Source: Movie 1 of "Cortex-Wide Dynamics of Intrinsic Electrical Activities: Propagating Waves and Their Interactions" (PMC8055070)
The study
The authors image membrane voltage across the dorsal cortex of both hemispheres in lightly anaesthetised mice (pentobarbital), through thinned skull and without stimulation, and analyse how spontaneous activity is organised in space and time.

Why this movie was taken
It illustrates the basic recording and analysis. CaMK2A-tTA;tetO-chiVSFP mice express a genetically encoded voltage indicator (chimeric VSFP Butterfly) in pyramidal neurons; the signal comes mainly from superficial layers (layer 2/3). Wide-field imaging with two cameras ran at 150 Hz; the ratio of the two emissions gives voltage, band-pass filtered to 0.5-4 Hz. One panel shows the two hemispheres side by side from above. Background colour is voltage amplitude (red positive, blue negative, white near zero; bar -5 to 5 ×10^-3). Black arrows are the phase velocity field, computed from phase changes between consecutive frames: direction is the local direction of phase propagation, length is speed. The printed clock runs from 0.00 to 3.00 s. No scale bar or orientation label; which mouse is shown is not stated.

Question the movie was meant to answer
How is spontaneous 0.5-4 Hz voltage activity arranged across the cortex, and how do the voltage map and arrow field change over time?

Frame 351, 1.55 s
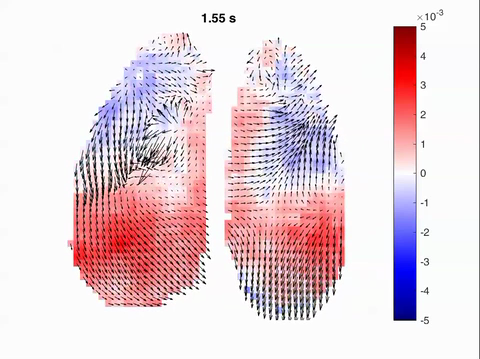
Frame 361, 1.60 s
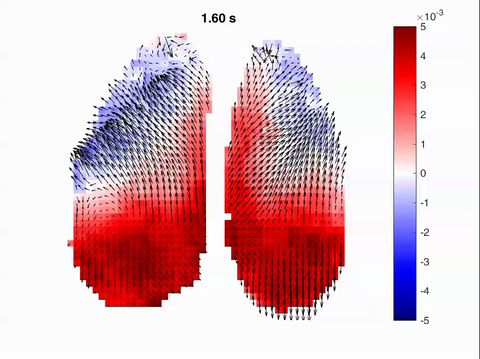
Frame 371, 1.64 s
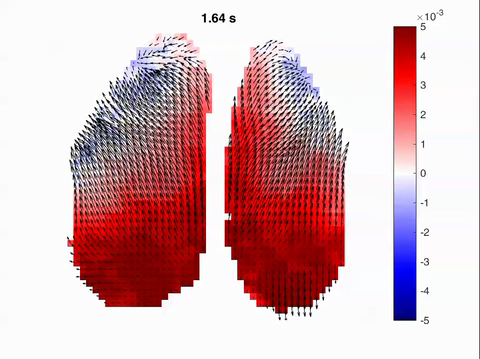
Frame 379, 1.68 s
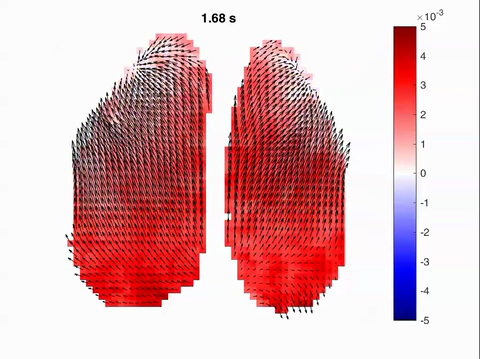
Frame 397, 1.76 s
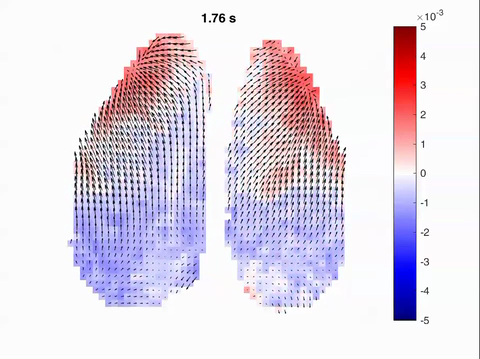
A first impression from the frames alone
Mirrored out-and-back loop: activity goes posteriorly by lateral cortex and returns along the midline. Seen: depolarisation occupies frontolateral cortex near 1.39-1.45 s, posterior cortex near 1.55-1.63 s, a medial strip extends frontally in both hemispheres by 1.55-1.60 s, and frontolateral cortex is the last positive territory near 1.76 s. The two hemispheres therefore traverse mirror-image loops. The medial strip is already weakly positive at 1.55 s while adjacent frontal cortex is negative. Established: retrosplenial-cingulate-frontal connections run along the medial wall. Inference: a medial pathway may let a posterior wave re-excite the frontolateral start zone once it recovers, making one wave seed the next phase; a common thalamic sequence is an alternative. It is seen once as a full loop.

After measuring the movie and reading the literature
One wave runs back, then reverses its path
Once in this three-second recording, a wave of activity in both halves of an anaesthetised mouse's cortex swept from the front outer edge towards the back and midline and then retraced almost the same slanting path, rather than circling back by a separate midline route.

Two tests the loop claim needs cannot be run here: event order against shuffling in long recordings, and the two emission channels for a blood signal. No perturbation exists. The sequence occurs strongly in 1 of 4 large posterior events in one clip.

What is seen is largely as the first reader described. Frontolateral cortex depolarises at about 1.42 s and again at 1.72 s; posterior cortex peaks once, near 1.63 s. A medial strip is positive beside negative frontal cortex at 1.55-1.60 s on both sides. Going out, lateral cortex leads medial cortex in 26 of 26 frontal rows per side; coming back, medial leads in 29 of 29 and 26 of 26, by 53-62 ms.

The strip has two histories. It first turns positive from the front, with the outgoing wave. Its anterior end then fades and rises again from behind. So there is real forward spread beside the midline. However, lateral and central columns rise in the same back-to-front order, and the strip's middle part first turns positive after posterolateral cortex, so 'front first' does not hold against every posterior region.

Is it a loop or a reversal? The fitted return direction is 184-200 degrees from the outward one, and the two delay maps anticorrelate at -0.85 on the left, -0.64 to -0.68 on the right, and -0.90 or stronger in both frontal halves. An oblique wave that retraces its path puts lateral cortex first on the way out and medial cortex first on the way back; no separate midline route is required. Against this, the turn is slightly over 180 degrees on both sides, the right whole-hemisphere match is moderate, and an artificial rotating pattern also gave a 180-degree turn with correlation -0.50. A small rotating component is therefore not excluded. Phase winding is brief on the left and absent on the right. An earlier argument from two spatial modes was unstable and is withdrawn.

Filter ringing does not make a second positive peak, though it distorts intervals. A sinus contribution to strip amplitude remains possible.

The source paper shows the outward wave (Fig 6A), the return with the medial edge ahead of frontolateral cortex (Fig 2A), the shared oblique axis used both ways (Fig 3), and counts reversals across 13 trials (Figs 6, 7). The 2017 paper's motifs match both limbs.

I judge this a known kind of direction reversal (about 80%). That one wave seeds the next, or uses a midline pathway, is untested (about 6-7%).

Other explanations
1. Separate midline re-entry (first reader). Untested causally. For: the strip's second rise runs back to front and medial leads lateral by 53-62 ms in all frontal rows; left ring winding of -1 at 1.55-1.58 s; turn slightly over 180 deg. Against: the strip is first filled from the front; all columns return back to front; the path is nearly retraced; no right-side ring winding in this window; local singularities are brief and of both signs; 1 of 4 events. About 7%.

2. Common thalamic sequence. Not testable here. For: left-right r=0.77-0.96, which callosal coupling would also give. Compatible with the reversal. About 8% as primary cause.

3. Filter ringing. The authors' filter is Chebyshev II with filtfilt; order and attenuation are not given. One simulated pulse never gave a positive side peak. Against my dismissal: with two real pulses 0.30 s apart the filter changed spacing to 0.38 s and ratio from 0.7 to 0.31, so it distorts intervals and amplitudes. About 2%.

4. Midline sinus or vessel. The needed test (two emission channels) cannot be run. For: strip-minus-neighbour residual is shared by the two sides (r=0.84-0.89 outside the window), best strip-neighbour lag is zero, and residual maxima (1.1-1.3) fall at 1.61-1.63 s, inside this event. Against: strip timing varies with front-back position and strip follows neighbours at r=0.87-0.95. It may add amplitude. About 3% as main cause.

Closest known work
Nearest: PMC8055070 (source, opened). Same limbs and same reversal concept, quantified. What is left: only the description of this one joined sequence with its row-by-row timing.

PMC5401891 (Shimaoka 2017, opened by passages): three global motifs under barbiturate, S to V, S to RS, and V to M (visual and secondary motor to primary motor cortex). These match the two limbs. Ordered pairs of motifs were not found in the passages read.

PMC10015011 (2023, opened by passages): anaesthetised global waves run mainly frontolateral to parietal-medial, the axis measured here. No loop found in the passages read.

PMC7189682 (2020, opened by passages): ketamine slow waves start mostly frontally, with a posterior, indicatively retrosplenial, spot in one of two mice. No paired sequence found.

PMC5326791 (2017, opened by passages): rat default-mode delta flow anterior to posterior, 5-10 Hz flow opposite, in waking and REM but not slow-wave sleep. Electrodes; no imaged loop.

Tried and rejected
- My first reading, that the strip belongs only to the outgoing wave: too strong. A second, back-to-front rise exists.
- Rank-2 timing argument: withdrawn, unstable.
- Winding and local singularities: brief, mixed sign; the same ring test gives longer runs at 2.80-2.97 s, where voltage is near zero, so it is unreliable alone.
- Whole-clip frontal-posterior lag: best r 0.29-0.39 at -0.02 to -0.04 s; no stable delay.
- Early frontal peak before a posterior event recurs at 0.82-0.83 s, but the second frontal peak (1.04-1.05 s) precedes the posterior one.
- Synthetic loop control for the turn angle: not discriminating.
- Midline residual: not decisive.
- Frame differences (first 60 only): none zero, but regular large and small steps, so timing is good to a few ms at best.

